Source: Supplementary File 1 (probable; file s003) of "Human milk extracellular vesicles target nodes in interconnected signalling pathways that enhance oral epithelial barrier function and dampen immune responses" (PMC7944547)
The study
The authors isolate extracellular vesicles (EVs) from mature human breast milk by differential centrifugation, density gradient and size exclusion chromatography, and test their effects on cultured gingival epithelial cells, TLR reporter cells and CD4+ T cells. A donor-matched EV-depleted milk sample, processed in the same way, is the procedural control.

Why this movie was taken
It appears to be a nanoparticle tracking analysis capture (NanoSight NS300, 405 nm laser, sCMOS camera) made to characterise the preparations. There are no cells and no fluorescent label: bright spots are light scattered by particles in suspension. Samples were diluted in PBS (1:100 for EVs, 1:10 for EV-depleted) and pushed through by a syringe pump at 20°C; each capture lasted 60 s. Single panel; whether it shows the EV or the EV-depleted sample is unsure. No clock or scale bar; 'clideo.com' is a video-editor watermark.

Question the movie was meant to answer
How many particles are in the sample, how do they scatter light, and how do they move?

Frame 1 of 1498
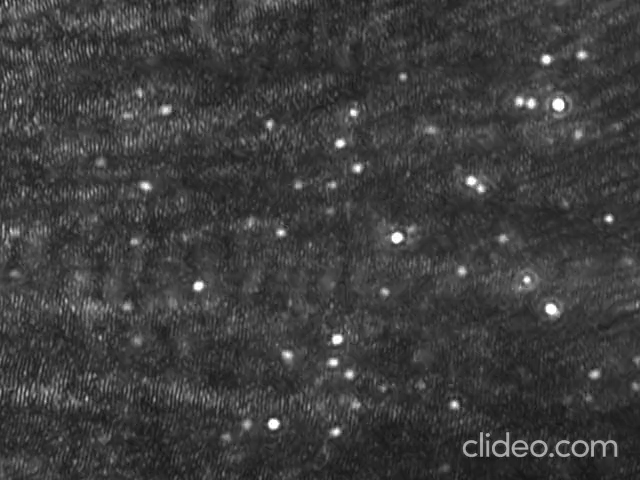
The particles suspended here come from human milk and are probably the extracellular vesicle preparation. The paper's companion capture is almost empty, usually showing no particle or one, as an EV-depleted sample or blank would, whereas this field is crowded; the file is unlabelled, so that remains an inference. In milk, vesicles are membrane-bound packets of protein and RNA, released by mammary epithelium and other milk cells either when multivesicular bodies fuse with the plasma membrane or by direct budding. Casein micelles overlap them in size and are usually co-isolated [PMC11648521], and unlabelled scatter cannot tell them, or lipid particles, from vesicles.

Once diluted in PBS, the particles make no movement of their own: solvent collisions jostle them while the pump carries them along. Smaller particles diffuse faster, so tracking that jitter over the coming frames can give hydrodynamic size, and counting gives concentration.

At this instant the suspension is dilute and mostly dispersed, with roughly 40 to 50 obvious particles, more if the faintest specks are counted, most well separated. They scatter very unequally, from faint specks to a few intense, ringed spots. Small-particle scattering rises about with the sixth power of diameter, so this suggests a mixed population, although refractive index and depth of focus also contribute. Two close pairs could be small aggregates or neighbours overlapping in projection; whether they travel together will help decide. One still frame shows neither diffusion nor flow.

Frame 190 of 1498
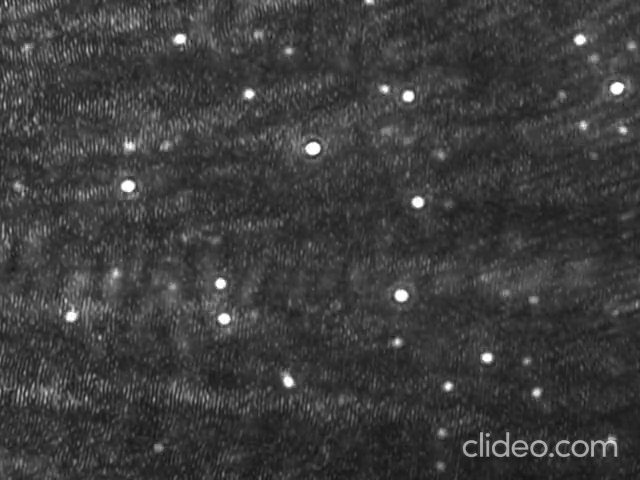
The particles are moving by Brownian motion on top of a slow rightward drift set by the pump. On average they advance about 1.5% of the field width per second with no net vertical movement, while individual steps scatter equally in all directions. Over roughly 5.5 s, the strongest scatterer near the centre travels rightward and downward, and another in the left half shifts rightward by less; a third nearby merely hovers. Such differences are what diffusion adds to one shared drift. The strong scatterers stay traceable longest mainly because they remain visible as they move in depth, whereas most faint ones cannot be matched across gaps of over a second.

Neither close pair from the opening frame remains recognisable about 1 s later, which favours chance overlap in projection over stable aggregates. One spot now has a fainter neighbour touching it, and the same test applies.

The visible count is now around 35 to 40, with fewer mid-brightness particles. Most tracks begin and end inside the field, not at its edges, so particles are being exchanged through the thin focal depth, not lost or merging. The motion still does not distinguish vesicles from other milk particles.

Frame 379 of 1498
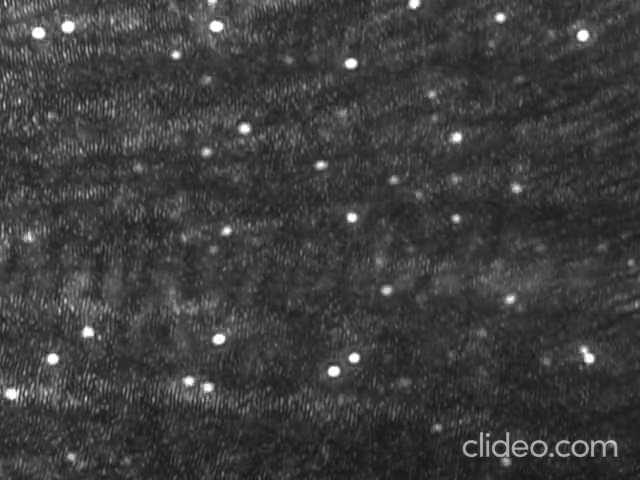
The particles keep diffusing while being carried along, and the new tracks separate the two motions better. Over the first 4 s or so, the two strong scatterers in the middle of the field move rightward, one ending slightly higher and the other at about its starting height, while another that appears later at upper left moves rightward and downward. The shared rightward component is the pump flow; the differing vertical steps, which average to nothing across the field, fit Brownian motion.

A fainter particle touches the central scatterer about 1 to 1.5 s in, but this scatterer is apparently alone soon after. The earlier touching pair also changes orientation and separates, favouring chance overlap over binding. A new touching pair at right remains untested.

The count holds near 40, yet the most intense, ringed scatterers are gone. Probably they diffused out of the focal depth or beam rather than breaking up. Brightness at any one instant is therefore a poor guide to particle size.

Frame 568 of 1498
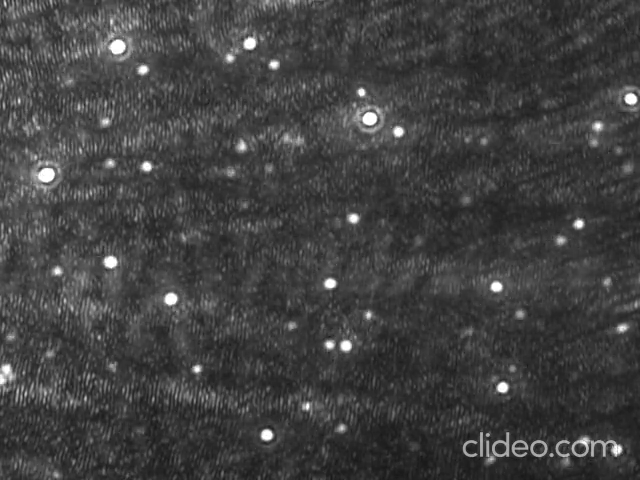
A new set of strong scatterers comes into view, a few across the left edge but most by appearing within the field, so exchange through depth supplies more of them than the pump does. One enters at the left edge about halfway through the interval and creeps rightward for almost 4 s. A central one moves right and upward for about 2.5 s, and another at right works its way toward the right edge in uneven steps. The shared rightward drift is the pump flow. The uneven steps fit Brownian motion alone: particles spread as widely across the flow as along it, so no variation in flow speed is needed. Strong scatterers step nearly as far as the rest, so their brightness need not mean a much larger size.

The left-edge particle's rings weaken within its last second or so while it stays traceable. In this method a focused particle is set to be a sharp point without rings [PMC3760643], so this fits movement in depth or through uneven illumination, rather than particle loss, as a cause of changing brightness.

The touching pair at right is unrecognisable after about 1 s, so binding remains unproven. Roughly 40 to 50 particles are visible, suggesting a broadly steady concentration despite continual turnover.

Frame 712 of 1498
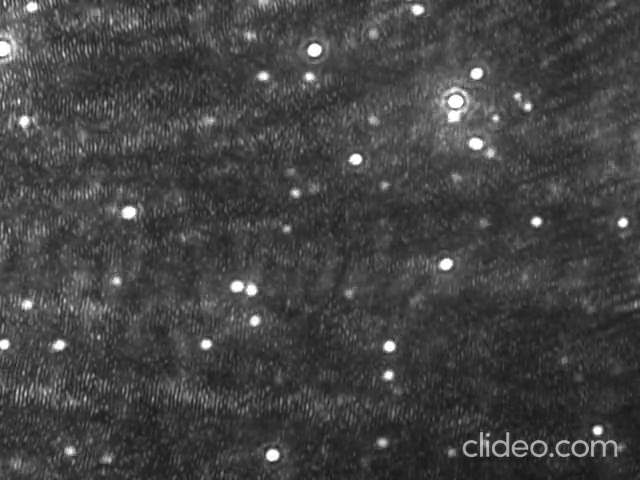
Pump flow shifts the particles in view sideways by about 2% of the field width per second, while diffusion scatters their paths and, by carrying them in and out of focus, does most of the replacing. The strong scatterer at upper left can be followed for nearly 5 s, creeping right and downward with unequal steps. At the right edge two strong scatterers leave within about 4 s, and by the end another has entered at the left edge, as rightward flow predicts, but most tracks end inside the field.

One scatterer at upper right also drifts rightward, but ever more slowly, over the last 4 s, wandering down and then up. Its rings strengthen meanwhile, probably as its depth or illumination changes rather than its size.

Smaller particles crowd this scatterer in the final 2 s, but their arrangement shifts. One close below it could be bound or merely overlapping. The strong particle in the right half has a faint neighbour first on its left, then on its right, at varying spacing, which suggests passing particles rather than a rigid aggregate.

Roughly 45 to 50 particles remain visible, so turnover still looks balanced.

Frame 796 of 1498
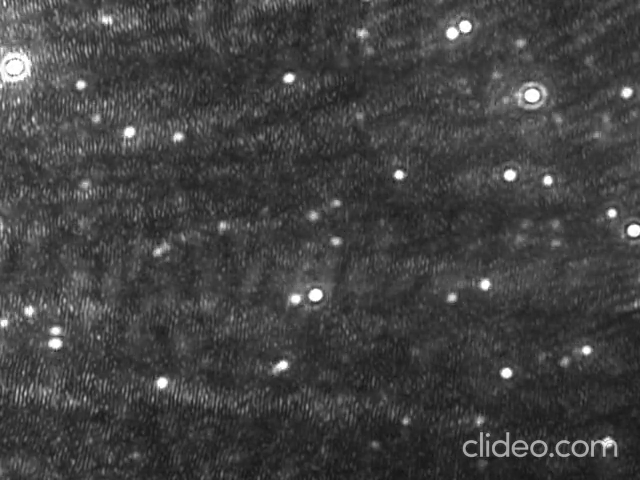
Brownian steps spread these particles around a single slow pump drift, so that a few get well ahead. The ringed scatterer at upper right and another at mid-right keep moving rightward for just over 3 s, covering about 12 to 15% of the field width, the latter reaching the edge; the central scatterer advances about 7%, close to the average of 5 to 6%. Diffusion alone would spread particles by about 4% either way in this time, and the tracks scatter about as widely up and down as along the flow, so the fast pair looks like the favourable end of chance. The very strong particle at the left edge hovers there with its rings varying, making only a small net advance, so its arrival alone is weak evidence for flow.

The companion below the upper-right scatterer was probably overlapping, not bound: its neighbours reshuffle within about 0.5 s, and that scatterer ends with no comparably bright neighbour touching it. Near the centre, two particles apparently converge, overlap and separate within about 1.5 s, again without lasting adhesion. A close pair at the top has turned while staying together for about 0.5 s, too briefly to call it an aggregate.

Roughly 40 particles remain visible, consistent with continued exchange.

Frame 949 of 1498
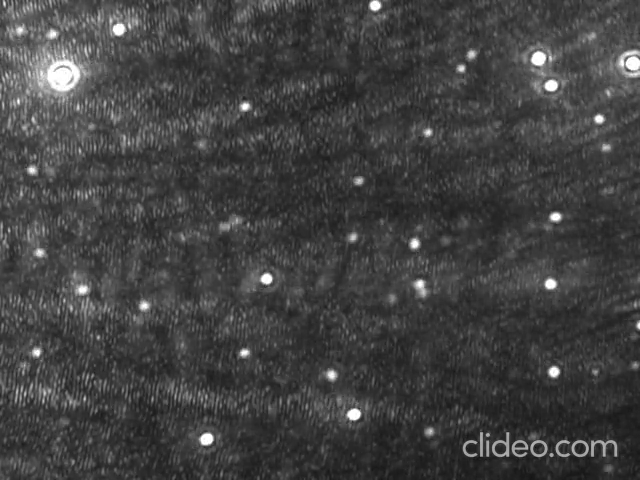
The larger scatterers are still being carried rightward, but not in step, which argues against pump pulses and fits independent Brownian motion on a steady drift; their spread is no wider along the flow than across it. The right-hand scatterer drifts for about 4 s and then nearly stalls, while the lower-left one stalls after 2 s and wanders downward. The lower-central one hesitates midway before advancing again. The upper-right particle reaches the edge in bursts. The very strong left-hand particle that had hovered now advances, fastest at the end. A second ringed one beside it vanishes within the last second, so their identities could be swapped.

The top pair is apart after 1 s, so its earlier turning was not binding. The lower-left pair stays close for about 3 s while turning and changing spacing, and the lower-central particle's companion shifts position before disappearing. Neither behaves like a rigid aggregate, though loose or brief association remains possible.

About 35 to 40 particles remain visible, within the earlier range.

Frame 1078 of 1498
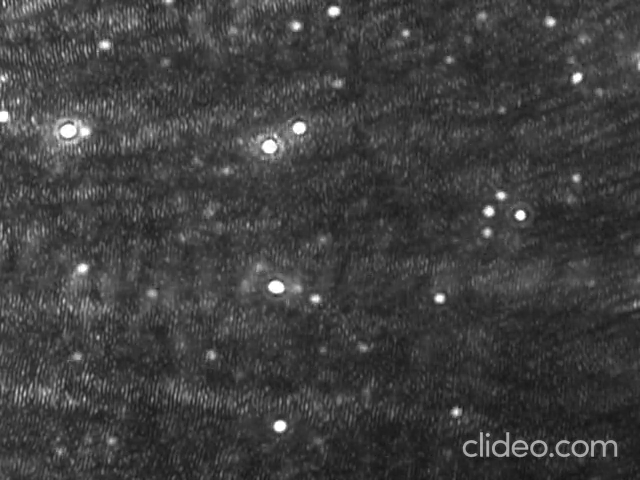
Diffusion is still pulling these particles apart while the pump carries them all along. Over about 5 s, the lower-left scatterer advances steadily rightward before slowing, and another right of centre travels rightward and upward for more than 4 s. The central scatterer backtracks leftward, then recovers to finish just beyond where it began. On the way it dims twice to a faint smudge, each time for about 0.1 s, before regaining its rings, so a particle's scatter can swing widely without the particle being lost. The ringed left-hand particle makes almost no net rightward progress but moves down, so its earlier acceleration did not last. Opposite vertical motions argue against one shared vertical current; independent Brownian steps explain them.

The left-hand particle gains a touching neighbour above it, is replaced by two similar unringed spots, then appears ringed again with a neighbour at its right. Loose association is possible, but so are overlap and exchange, and changing depth probably alters the rings. A touching pair at right becomes separate spots within about 1 s, again favouring overlap.

About 40 to 45 particles remain visible, so the concentration looks steady.

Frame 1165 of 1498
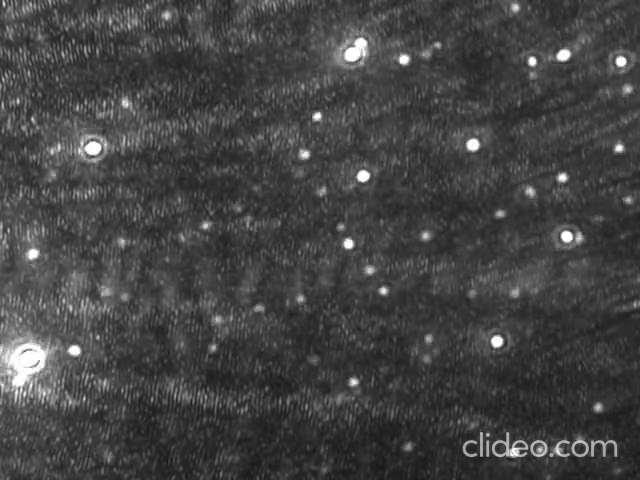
One of the most intense scatterers yet comes in at the lower-left edge. Its rings first show there within about 0.3 s, it straddles the edge for the next 2 s as Brownian steps move it in and out, and it enters properly only in the last second. Such halting entry needs no special size, because the drift is so slow that random steps rival it over a second or so. Its intense scattering could mean a large particle or aggregate, perhaps lipid-rich or a vesicle cluster, although its broad rings depend partly on focus. Its touching spot below is new and untested.

The central pair shows diffusion well: both particles move rightward, but one wanders upward while its neighbour descends, so they separate rather than travel as a unit. The upper one seems to fade abruptly at the end, probably leaving the focal depth. The left-hand particle loses its rings, dims and becomes ringed again with little net movement over the last 2 s, supporting depth changes over growth or breakup. Its touching neighbour is gone within 0.6 s, and the lower-central particle's companions switch sides, again favouring overlap.

About 45 to 55 particles are visible, slightly more than before but within plausible turnover.

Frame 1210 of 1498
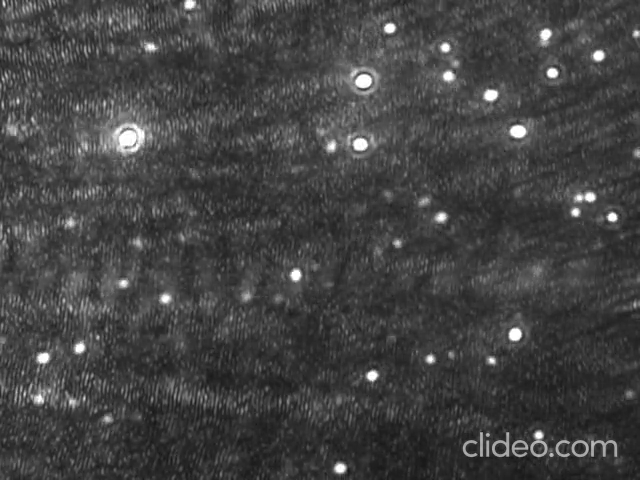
Depth changes now dominate how strongly these particles scatter. Over about 1.8 s the very intense lower-left particle barely advances, yet in the last half second or so it loses its rings and shrinks to an ordinary spot. It can be followed without a break through this change, so one particle has altered its scattering, most likely by drifting in depth or through uneven light. Its brightness is therefore weak evidence of size, but its steps are shorter than most, which would suit a somewhat larger particle. The upper-left particle does the reverse, dimming, then brightening and regaining rings as it creeps rightward.

The intense particle's companion stays below it but at widening, uneven spacing, so they are not rigidly joined. The touching pair at the top parts within about 0.3 s, its ringed member wandering downward. Doublets near the centre and right also separate within a fraction of a second, favouring overlap.

The scatterer right of centre drifts rightward faster than average and the lower-right one at about the average rate, a difference Brownian steps can supply. About 40 particles remain visible, again within the usual range.

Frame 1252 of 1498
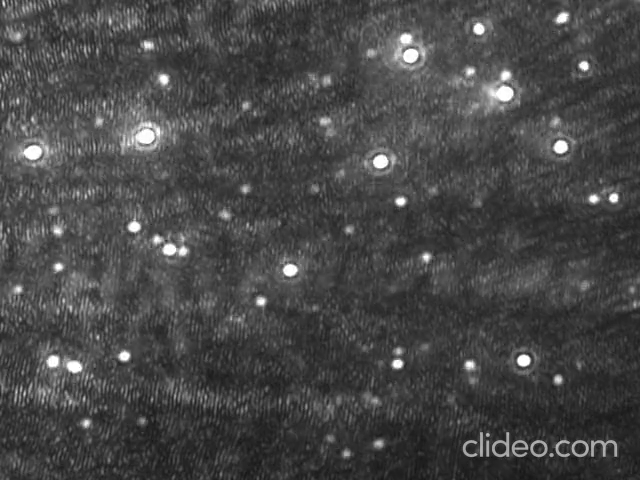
Depth and local illumination keep changing how strongly these particles scatter, while flow and diffusion move them unevenly. The clearest case is at upper right: one spot, moderate at first, turns intense and ringed, drops to a faint smudge, then recovers within about 0.3 s, yet barely moves sideways. Passage through the focal depth or an uneven beam could do this, as could interference or overlap with a passing particle. Tumbling of an irregular aggregate is a weaker candidate: a particle a few hundred nanometres across should reorient in water within milliseconds, so its flicker would mostly average out, and only something near a micrometre would turn this slowly.

Over about 1.7 s, the upper central scatterer moves rightward and upward, fastest late on. The lower central one advances for about 0.6 s and then stalls. A strong particle appears near the left edge, advances and slips back, as Brownian steps that outweigh the slow flow would allow.

The right-centre particle gains a touching neighbour that separates within about 0.3 s, favouring overlap. A new triplet left of centre remains untested. Roughly 45 particles are visible, consistent with steady turnover.

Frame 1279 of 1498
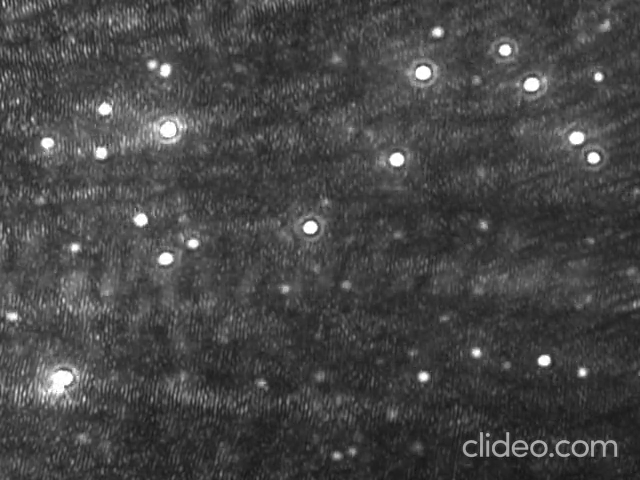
Brief overlap and rapid changes in scattering again account for most of what these particles appear to do. At right, a particle approaches the ringed scatterer from its upper left and touches it about 0.35 s in. The two then merge into a single spot, and by about 0.9 s two spots reappear and move further apart, so projection is likelier than binding or fusion.

The upper-right scatterer flares to a broad glare over about 0.35 s, then falls to an ordinary spot, while a particle just above it later brightens and gains rings. These opposite changes argue against laser flicker; changing depth or local illumination remains likely, with overlap possible for the flare.

The triplet left of centre breaks up within about 0.4 s. At lower left, a faint third particle lies between the two members of the pair; it brightens over about 0.5 s into an intense, ringed scatterer as the right-hand member fades, while the left-hand one stays as a separate spot tucked against it. So the intense spot is one particle changing its scattering, not two joining, though whether it is the intense particle that dimmed here earlier cannot be told.

The lower-central scatterer resumes its advance, mostly upward, while the upper-central one turns downward, as diffusion would allow. About 35 to 40 particles remain visible.

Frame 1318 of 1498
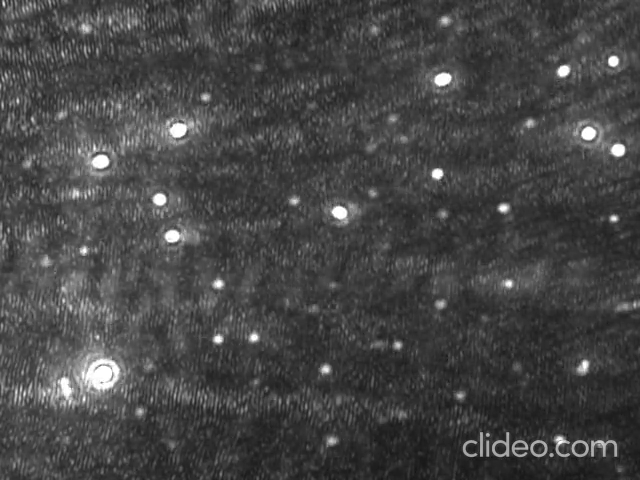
The intense lower-left particle leaves its crowd, while its smaller neighbours rearrange behind it. They touch it for about the first second, then two lie apart from it and from each other, so their earlier contact was probably overlap rather than association. Over about 1.5 s the intense one advances rightward in uneven steps and keeps broad rings for the final second. Its steps are as long as the average, so nothing in its motion yet marks it as large; defocus could make the rings.

The right-hand pair merges again about 0.5 s in, then parts to a wider spacing, further evidence against lasting adhesion. The upper-left scatterer merely hovers while others travel, as Brownian steps against a slow drift allow. The particle that flared at upper right flares again, dims by about 0.8 s and partly recovers while moving rightward; its neighbour above fades away, probably leaving focus.

Roughly 35 to 40 particles remain visible, consistent with continued exchange.

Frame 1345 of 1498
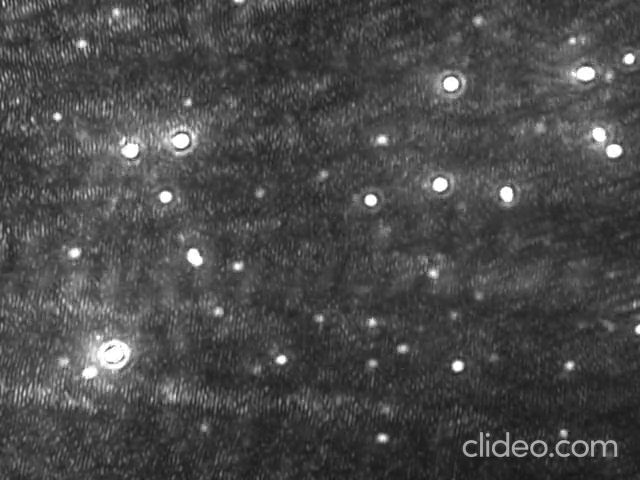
Transport remains local: neighbouring particles advance, hover or wander independently. Over about 1.1 s, one upper-left scatterer moves rightward while its ringed neighbour hovers, narrowing their gap, and the central one also advances. The intense lower-left particle stalls for about half a second, then moves upward and slightly rightward. Its rings persist, but its steps still match the average, so defocus explains them better than large size. One of its trailing neighbours separates from the other and catches up to touch it, so my earlier picture of the neighbours falling behind was temporary.

The upper-right particle flares near 0.5 s, dims sharply by 0.7 s and brightens again by the end, while creeping steadily rightward. Its steps are shorter than most, as expected of a particle roughly 1.5 to 2 times the typical diameter. Even so, tumbling should be too quick to show as such slow flicker unless it approaches a micrometre, so changing depth, uneven light or interference is likelier.

The right-hand pair closes almost to touching again. Repeated encounters suit neighbours sharing the same drift, but leave weak association possible. A new doublet in the left half is untested. About 45 particles remain visible.

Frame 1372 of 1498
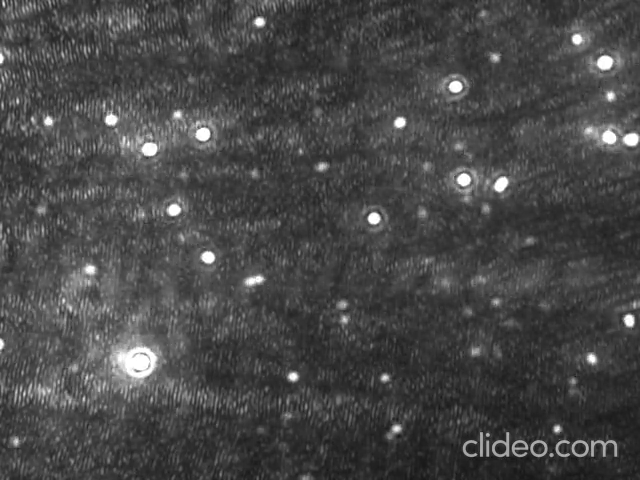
Overlap and diffusion keep rearranging these particles, but one new pair may hold together. Left of centre, two faint particles close on each other over about 0.4 s, merge into one spot at roughly 0.55 s, then appear as a touching doublet that stays together to the end. Half a second is too short to call this binding. The earlier left-half doublet becomes a single spot within about 0.2 s and remains so, through overlap, turning in depth or loss of one member from focus.

The intense lower-left particle advances rightward, stalls midway and advances again, dipping then rising, while its rings persist. The upper-left ringed particle that hovered now moves with its neighbour, so its earlier hovering was temporary. The central scatterer gains on a neighbour that barely shifts.

The upper-right particle dims over about 0.7 s and brightens again, still with shorter steps than most, consistent with depth changes in a somewhat larger particle, while a lower right-of-centre particle fades to a smudge, probably leaving focus. About 40 remain visible.

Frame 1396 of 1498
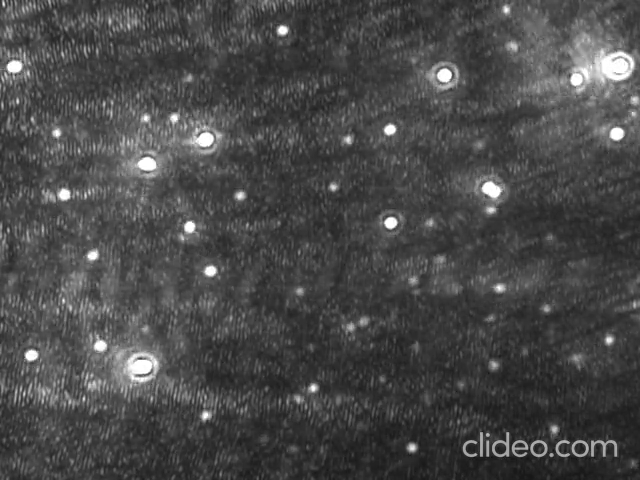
Two right-of-centre particles give the best candidate yet for a brief association, although diffusion and flow still explain most movement. They close to touching within about 0.3 s, merge into one spot, reappear stacked, then side by side, and end overlapping. This contact of about 0.65 s, with repeated turning, could be loose attachment; changing separation argues against a rigid aggregate. Chance overlap remains possible: independent particles diffusing at this rate would overlap for a third of a second typically, and for longer than 0.6 s in roughly a quarter of encounters. A fainter third particle lies just below from about 0.65 s. The faint left-of-centre doublet, which I thought might hold together, parts within about 0.3 s, favouring overlap.

The intense lower-left particle barely moves but shrinks and then regains broad rings, while the upper-right particle flares repeatedly, again consistent with changes of depth or local illumination. Two particles enter at the left edge and one leaves at the right, as pump flow predicts, yet the upper-central ringed particle wanders upward and leftward against it, fitting Brownian motion. Roughly 40 to 45 particles remain visible.

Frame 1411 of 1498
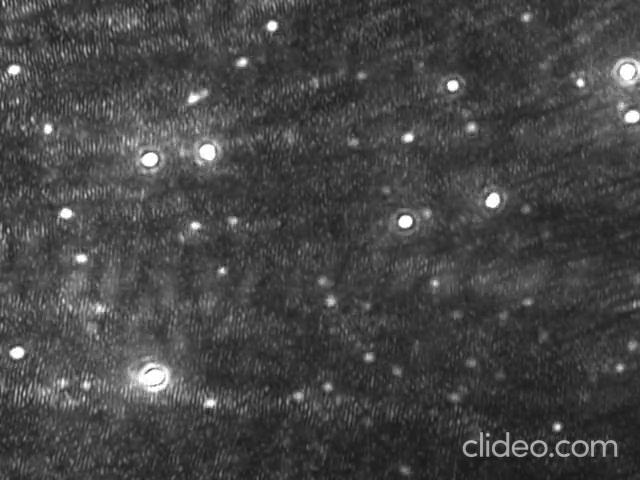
The right-of-centre pair remains the best candidate for loose association, as diffusion keeps moving its smaller member around its larger one. Over about 0.6 s they merge, the companion shows at upper left, disappears into the larger spot, emerges at upper right and overlaps again. Contact now totals about 1.25 s, longer than all but about one in twenty chance overlaps should last at this rate of diffusion. With many encounters on view that is suggestive rather than decisive, and exchange with another particle while merged could look the same. The fainter third particle drifts off to the lower right, so it was probably only passing.

Brownian steps can locally outweigh pump flow: a far-left particle and one near the top both shift leftward, while the central and intense lower-left particles advance. The upper-central particle now moves rightward and downward as its rings weaken, so its upstream wandering was temporary. The right-edge flaring particle shrinks and regains rings, again fitting depth changes.

A stacked pair at lower left separates within about 0.2 s; a new touching pair at upper left is untested. About 40 to 45 particles remain visible.

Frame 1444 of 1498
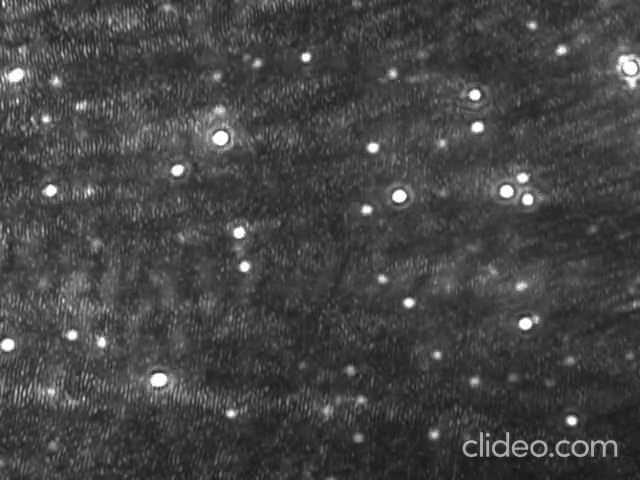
The right-of-centre pair now looks less like an attachment: its particles keep meeting and parting while a third joins them. They appear stacked by about 0.25 s, acquire a second neighbour by 0.45 s, show gaps near 0.9 s, nearly touch again, and finish as three separate spots. My best candidate for loose association is therefore weaker. Repeated encounters between neighbours sharing the same drift are enough to explain it, though transient sticking is not excluded, and members may have exchanged.

Diffusion still competes with pump flow. The central scatterer moves mostly upward and slightly upstream, and one on the left moves leftward and upward, while a top particle and the upper-central one advance. The two upper-left scatterers both move rightward but part vertically; the trailing one loses its rings.

The intense lower-left particle rises, returns almost to its start, and loses and regains its rings before dimming again, fitting depth changes. It still takes average steps, so its brightness has not been matched by slower diffusion. The upper-left touching pair becomes one spot within about 0.45 s, probably overlap or loss of one from focus. About 40 particles remain visible.

